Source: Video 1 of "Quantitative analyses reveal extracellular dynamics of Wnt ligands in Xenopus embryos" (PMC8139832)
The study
The authors ask how the secreted signalling protein Wnt8 and the secreted Wnt inhibitor Frzb move in the space between cells of living Xenopus laevis embryos, using fluorescent fusion proteins, live confocal imaging, local photoconversion and modelling.

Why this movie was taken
It is one example of a photoconversion assay on a very small area of a cell boundary. The embryo was injected with mRNA for Wnt8 fused to mKikGR, a protein that fluoresces green until 405 nm light converts it to a red form. The animal cap region of a gastrula (stage 10.5-11.5) is filmed in a single view at about 25 frames per s for about 20 s. The blue box (20 pixels, 1.66 µm wide; 2.49 µm tall) marks the area that is photoconverted after about 4 s and in which red fluorescence is then measured for about 16 s. Playback is real time. A second Wnt8 example and a Frzb example are in other movies.

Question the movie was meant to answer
What happens over the following seconds to Wnt8 photoconverted in a small area of the cell boundary, inside the box and around it?

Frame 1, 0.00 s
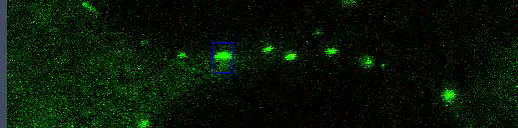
Wnt8 is a lipid-modified signalling protein that animal cap cells secrete into the narrow gap between neighbouring membranes, where it must reach Frizzled receptors on other cells. Earlier work in Xenopus showed that much of it is held there by clusters of heparan sulfate proteoglycans, so its spread depends on how long each molecule stays bound, how fast free molecules diffuse, and how much is internalised.

At this moment Wnt8-mKikGR is entirely in its unconverted form, with no appreciable converted signal above noise. Wnt8 is distributed unevenly: discrete puncta line up along what is most likely one cell boundary, separated by stretches with little detectable protein, as expected if local binding sites concentrate it. One of the brightest accumulations lies inside the box and nearly spans its width, so conversion will mark mainly this cluster. The faint, diffuse signal in the areas to either side is probably Wnt8 inside expressing cells, although autofluorescence could contribute. Puncta off the line may be vesicles or parts of other boundaries.

A single frame cannot separate a static cluster from one that constantly exchanges molecules. Converting this small pool tests that: bound Wnt8 should persist in the box, while mobile Wnt8 should leave and perhaps appear at neighbouring puncta.

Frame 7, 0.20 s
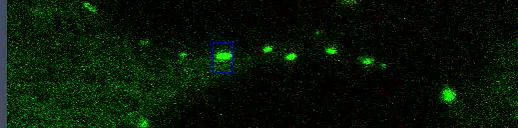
The Wnt8 clusters hold their positions along the boundary over these 0.2 s, and no converted protein has appeared, so this is still the baseline before the 405 nm pulse. The cluster in the box and its brighter neighbours keep their spacing and approximate brightness. The faintest puncta vary only as much as noise from frame to frame, so they give no evidence of Wnt8 arriving or leaving.

Even this short stability is informative. An unbound protein of this size, diffusing at perhaps 10 µm²/s or more in extracellular fluid, would typically move about 2 µm along the boundary in this time, farther than the box is wide. A free droplet of Wnt8 would therefore have blurred away, so the puncta are probably maintained by binding sites, plausibly heparan sulfate clusters, or are enclosed in vesicles. Stable puncta do not mean stable molecules, though: Wnt8 could be leaving and being replaced at equal rates, unseen until one pool is marked.

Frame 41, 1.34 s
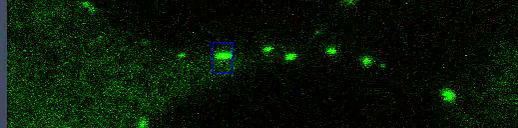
The Wnt8 clusters remain anchored along the boundary for another 1.1 s, and no converted Wnt8 rises above noise, so this is still the baseline. The cluster in the box and its neighbours shift by no more than about 0.1 µm. Vesicles carried by motors commonly move at around 1 µm/s, so active transport of these puncta is unlikely over this interval, although docked or tethered vesicles remain possible. Over the same time a freely diffusing protein could travel roughly 5 µm, past the next bright cluster, which strengthens the case that binding or confinement holds these accumulations together.

A very faint punctum beyond the dim one on the left is harder to see now, but it flickers close to the noise, so this is not evidence of Wnt8 loss. The steadiness of the boundary also helps the coming test: if this continues, tissue drift will not explain converted signal leaving the box.

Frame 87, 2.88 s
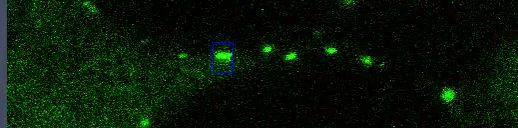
The Wnt8 clusters stay in place and close to constant in brightness for another 1.5 s, and no converted Wnt8 rises above noise, so the pulse has not yet come. Any net gain or loss of Wnt8 in the boxed cluster is too small to see here. Since secretion, binding, release and uptake presumably continue, each accumulation is either near balance or turning over slowly on this timescale.

The small punctum beside the last cluster of the row fades and returns between frames, so it shows neither capture nor release of Wnt8. The very faint punctum at the edge of the expressing cell, beyond the dim cluster, does weaken and stay weaker. A slight change of focus or a small loss of Wnt8 could each explain that. The diffuse signal in the expressing cell only fluctuates.

The main clusters dim by less than a tenth over the whole baseline, which suggests that scanning bleaches little unconverted protein. That does not rule out bleaching of the converted form, which could later resemble Wnt8 leaving the box.

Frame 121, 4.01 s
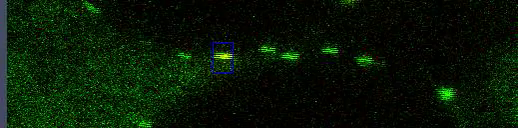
The 405 nm pulse has now marked the Wnt8 in the boxed cluster. The cluster stayed steady and unconverted until 3.97 s, then at 4.01 s converted signal appears over it, overlapping the unconverted form. Conversion of mKikGR-type proteins is irreversible [PMC2838829], so these molecules keep their mark wherever they go. As the converted form appears, the unconverted signal in the box drops by about a quarter. The new signal therefore reports a change of label on Wnt8 already there, not Wnt8 arriving, and conversion is partial.

The clusters appear split into offset lines here, including those far from the box. This is a scan-line misalignment after the pulse and not Wnt8 spreading.

The diffuse protein of the expressing cell, whose tapering edge lies under the box, also gains weak converted signal, strongest in the box and fading over several micrometres toward the cell body. It is therefore mostly mKikGR-tagged protein rather than autofluorescence. The mark either diffused this far during or just after the pulse, or stray light converted some protein outside the box. The neighbouring clusters show no clear converted signal, so strong marking is confined to the boxed cluster.

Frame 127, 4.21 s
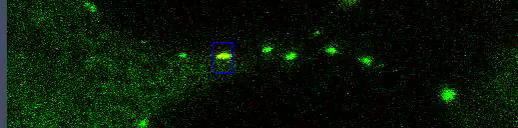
The marked Wnt8 stays in its cluster through the first 0.2 s after conversion, with no measurable loss. Converted and unconverted forms still overlap in one compact accumulation that has not broadened along the boundary, and the clusters on either side remain essentially unmarked.

A freely diffusing protein could already have crossed the half-width of the box, about 0.8 µm, so the Wnt8 still visible here is probably bound, plausibly to heparan sulfate, or enclosed in a vesicle. The diffuse protein of the expressing cell behaves differently: weak converted signal already extends about 5 µm from the box along the tapering cell edge. That pool is probably soluble and inside the cell, either in the secretory pathway or as free tag. It should not be read as Wnt8 moving through the extracellular gap. A small unbound extracellular fraction could also have escaped unnoticed.

The faint punctum just off the boundary was already present before the pulse and only flickers. It is unconverted, so it gives no sign of having captured marked Wnt8.

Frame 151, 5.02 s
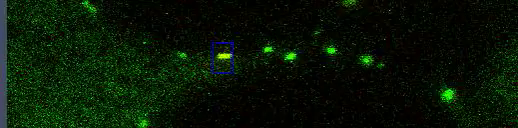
Most of the marked Wnt8 is still held in its cluster about 1 s after conversion. Its converted signal has fallen by only about 5% and stays compact, with no broadening along the boundary. If many molecules were detaching for good within a few tenths of a second, the cluster should already look much weaker, so visible Wnt8 probably stays longer than that. Rapid unbinding followed by rebinding within the same cluster would look the same, as would enclosure in a vesicle.

The weak converted signal in the expressing cell's diffuse pool has meanwhile dropped by about a third near the box. A pool that thins this fast is mobile, probably mixing into the cell body. The contrast between the two pools shows that the assay detects rapid loss when it occurs.

The nearest clusters lie about 3.5 µm away on either side, within reach of freely diffusing Wnt8 in this time, yet neither builds up converted signal. Either little has been released, or what escaped was too dilute to detect. Unconverted Wnt8 also does not visibly build up in the marked cluster, so there is no sign of rapid replacement.

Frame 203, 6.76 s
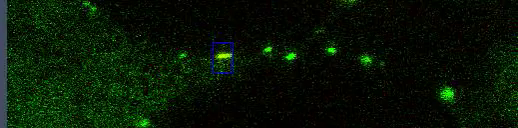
Most of the marked Wnt8 is still in its cluster about 2.8 s after conversion, so its retention there now outlasts free diffusion many times over: an unbound molecule would need only tens of milliseconds to leave the box. Converted signal stays confined to the same accumulation and does not creep along the boundary.

A slow loss has become measurable, however. The cluster's converted signal is down by roughly a sixth since the pulse, a fall hidden by noise in any single frame. A loosely held fraction may be detaching, or the converted form may be bleaching; these cannot be separated yet. The expressing cell's diffuse converted signal has lost about half its strength close to the box in the same time, so the intracellular pool disperses much faster than the cluster.

The neighbouring clusters do not build up converted signal, so they show no detectable capture of marked Wnt8. They have shifted by only about 0.1 µm or less, which argues against boundary drift as a cause of the loss.

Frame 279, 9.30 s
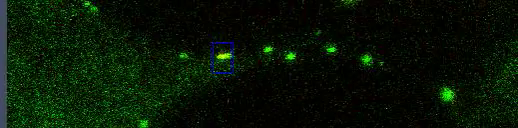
The boxed cluster still holds about three quarters of its marked Wnt8 about 5.3 s after conversion, so retention now extends over several seconds. Converted signal stays overlapped with the unconverted form in the same compact spot. Loss over this interval is slight, within the frame-to-frame variation, but the level remains clearly below that just after the pulse. If molecules left for good with a half-time of 1 to 2 s, little marked protein should remain, so release is slower than that. Bleaching may contribute to the fall.

Neighbouring clusters do not build up converted signal, so capture of released Wnt8 remains undetected. The marked cluster also does not move off the boundary into a cell. That does not exclude endocytosis, since clathrin-coated pits in other cells typically take 30-60 s to form and pinch off [PMC2731173]. Long-lived binding, plausibly to heparan sulfate, or local rebinding fits best, although a tethered vesicle remains possible.

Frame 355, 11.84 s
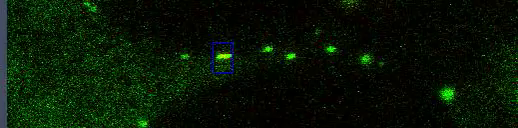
The boxed cluster retains about two thirds of its marked Wnt8 about 7.8 s after conversion, and its converted signal falls steadily over these 2.5 s. Converted and unconverted forms still overlap in one accumulation of unchanged width, so marked Wnt8 declines in place rather than spreading along the boundary. Gradual unbinding would produce this; bleaching of the converted form could add to it. Bleaching could mimic loss but not retention, so the persistence is a robust sign that most of the pool exchanges slowly.

The neighbouring clusters shift by less than 0.2 µm and do not build up converted signal, so there is no detectable transfer of marked Wnt8. If molecules leave the cluster, they are probably diluted or lost before enough gather elsewhere to be seen.

Earlier Xenopus work linked Wnt8 to N-sulfo-rich heparan sulfate clusters that also support receptor signalling complexes [PMC5719454]. Such a cluster could plausibly hold Wnt8 near its receptors here, but neither heparan sulfate nor receptors are labelled.

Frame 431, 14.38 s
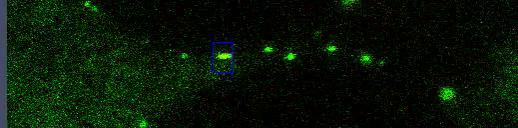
The boxed cluster holds a little over half of its marked Wnt8 about 10.4 s after conversion. Its converted signal continues to fall over this interval, while both forms remain overlapped in one compact accumulation. The unconverted Wnt8 in the cluster stays nearly level meanwhile, which could mean that unmarked molecules replace marked ones, although its brightest part is saturated and a small change could be missed.

The longer wait tightens the limit on turnover: if the whole pool left with a half-time of 3 s, only about 9% of the mark would remain, far less than is seen. The visible pool therefore persists for many seconds, through slow unbinding, repeated local rebinding or enclosure.

Neighbouring clusters do not build up converted signal, so released Wnt8 is not visibly recaptured there. The paired puncta at the upper edge of the expressing cell dim gradually over about 3 s. They are unconverted, so this says nothing about marked Wnt8; a slight focus shift or local movement is likely.

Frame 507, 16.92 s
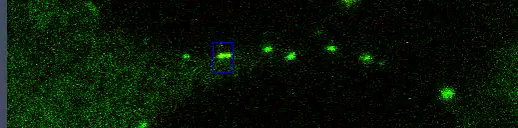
The boxed cluster still holds about half of its marked Wnt8 about 12.9 s after conversion, with both forms overlapping in one compact accumulation. The loss continues but slowly, as expected if molecules detach a few at a time. Unconverted Wnt8 here stays nearly level while the neighbouring clusters fade slightly, a weak hint that unmarked Wnt8 replaces what leaves. Saturation and faster bleaching of the converted form could produce the same impression. Neighbouring clusters do not build up converted signal, so no transfer is detectable.

One change lies beside the marked pool: the dim cluster nearest the expressing cell creeps roughly 0.1 µm toward the box and brightens, while the central clusters barely move. It gains only unconverted signal, so this is not capture of marked Wnt8. Slight local movement of the membrane, bringing the cluster into better focus, is a likely explanation, although arrival of unmarked Wnt8 is possible.

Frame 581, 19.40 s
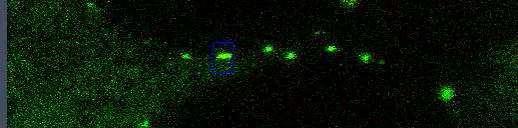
The boxed cluster still holds about half of its marked Wnt8 about 15.4 s after conversion, near the end of the recording, so much of this pool is retained rather than freely mobile. Converted and unconverted forms still overlap in one compact accumulation. Converted signal has nearly levelled off in this interval, which could mean that the remaining molecules are held more tightly, although the noise would also allow continued slow decline. If the whole pool left with a 5 s half-time, only about 12% of the mark would remain. The observed half-time, about 14 s with any bleaching included, is much longer.

Neighbouring clusters do not build up converted signal. Long-lived binding or local rebinding, plausibly on heparan sulfate, fits best; a tethered vesicle or a small, quickly lost free extracellular fraction cannot be excluded.

The paired puncta at the expressing cell's upper edge flicker but do not recover lastingly. The faint off-boundary punctum also only flickers, and it is unconverted, so it does not show capture of marked Wnt8.

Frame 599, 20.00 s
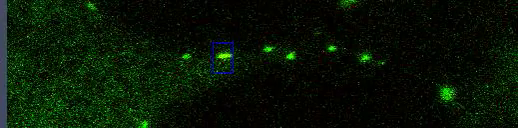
The boxed cluster holds about half of its marked Wnt8 at the end of the recording, about 16 s after conversion, and nothing in the system clearly changes over this last 0.6 s. Converted and unconverted forms still overlap in one compact accumulation, and no neighbouring cluster has built up converted signal. The faint off-boundary punctum only flickers, so it is not accumulating Wnt8.

For this boundary, much of the visible Wnt8 is therefore held in place for many seconds, probably by surface binding, with no detectable spread to other clusters. It is not permanently immobile: the gradual fall in marked signal is what slow exchange between abundant bound and rare free Wnt8 would give, although bleaching accounts for an unknown share. Freely diffusing Wnt8 has been reported in Xenopus embryos [PMC7371957], and escaped molecules here would be too dilute to see.

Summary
Wnt8 secreted by animal cap cells gathers in discrete clusters along what is probably one cell boundary. From 0 to 3.97 s the main clusters hold their places and approximate brightness, although free protein would disperse in a fraction of a second, so binding or enclosure must maintain them. At 4.01 s the 405 nm pulse has permanently marked part of the Wnt8 in the boxed cluster, and the unconverted form there drops by about a quarter. Marked Wnt8 stays compact in that cluster but declines gradually, to roughly 80% at 6.76 s, 55% at 14.38 s and half at 20.00 s. No neighbouring cluster builds up converted signal. A weak converted haze in the expressing cell beside the box behaves differently, reaching about 5 µm within 0.2 s and losing half its strength near the box in 2 to 3 s.

Earlier Xenopus work showed that heparan sulfate clusters hold Wnt8 at the cell surface [PMC5719454]. Slow unbinding or repeated local rebinding there probably explains the retention and slow loss, although a tethered vesicle is possible. Such binding could keep Wnt8 near its receptors while a rare free fraction spreads.

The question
In the box, about half of the marked Wnt8 in the cluster is still there after 16 s, and the rest is lost gradually, with a half-time of about 14 s before any bleaching correction. Outside it, other clusters show no detectable capture; the only spread is a faint, fast one in the expressing cell's diffuse pool. The frame at 2.88 s gives the unmarked baseline, 4.01-4.21 s the conversion and first retention, and 6.76, 14.38 and 20.00 s the slow decline beside unmarked neighbours.

The movie answers the question partly. It shows a long-retained pool that loses its mark slowly, but release and bleaching of the converted form cannot be separated, and a small free extracellular fraction could escape unseen. Neighbouring unconverted clusters mostly fade by about 10-25% after the pulse, less than the marked signal, but the converted form may bleach at a different rate. The second Wnt8 example shows a similar slow decline. A bleaching control on fixed embryos and many repeats are needed.

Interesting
1. The expressing cell's diffuse signal converts and then disperses within seconds, so it is mainly mobile tagged protein inside the cell. It may be Wnt8 in the secretory pathway or tag cleaved from Wnt8. A red measurement over the whole box includes this pool, which could add a fast phase that is not extracellular. Confidence is moderate for a mobile pool, low for its identity, because stray light may have converted some of it in place. A membrane marker and a blot for free tag would help.

2. The dim cluster nearest the expressing cell moves about 0.3 µm toward the box between 0 and 20 s. Clusters at the other end of the row move 0.2-0.3 µm, but mostly across the row, while those beside the box barely move. Slight bending or tilting of the boundary could carry anchored Wnt8 with it; simple shortening fits less well. Confidence is low to moderate, because focus drift could mimic this. Membrane labelling and z-stacks would help.

3. The large, isolated punctum away from the row persists throughout. It could be an endosome or a cluster on another boundary, and I cannot tell which. A membrane marker, an endocytic tracer and extracellular antibody staining without permeabilisation would distinguish them.

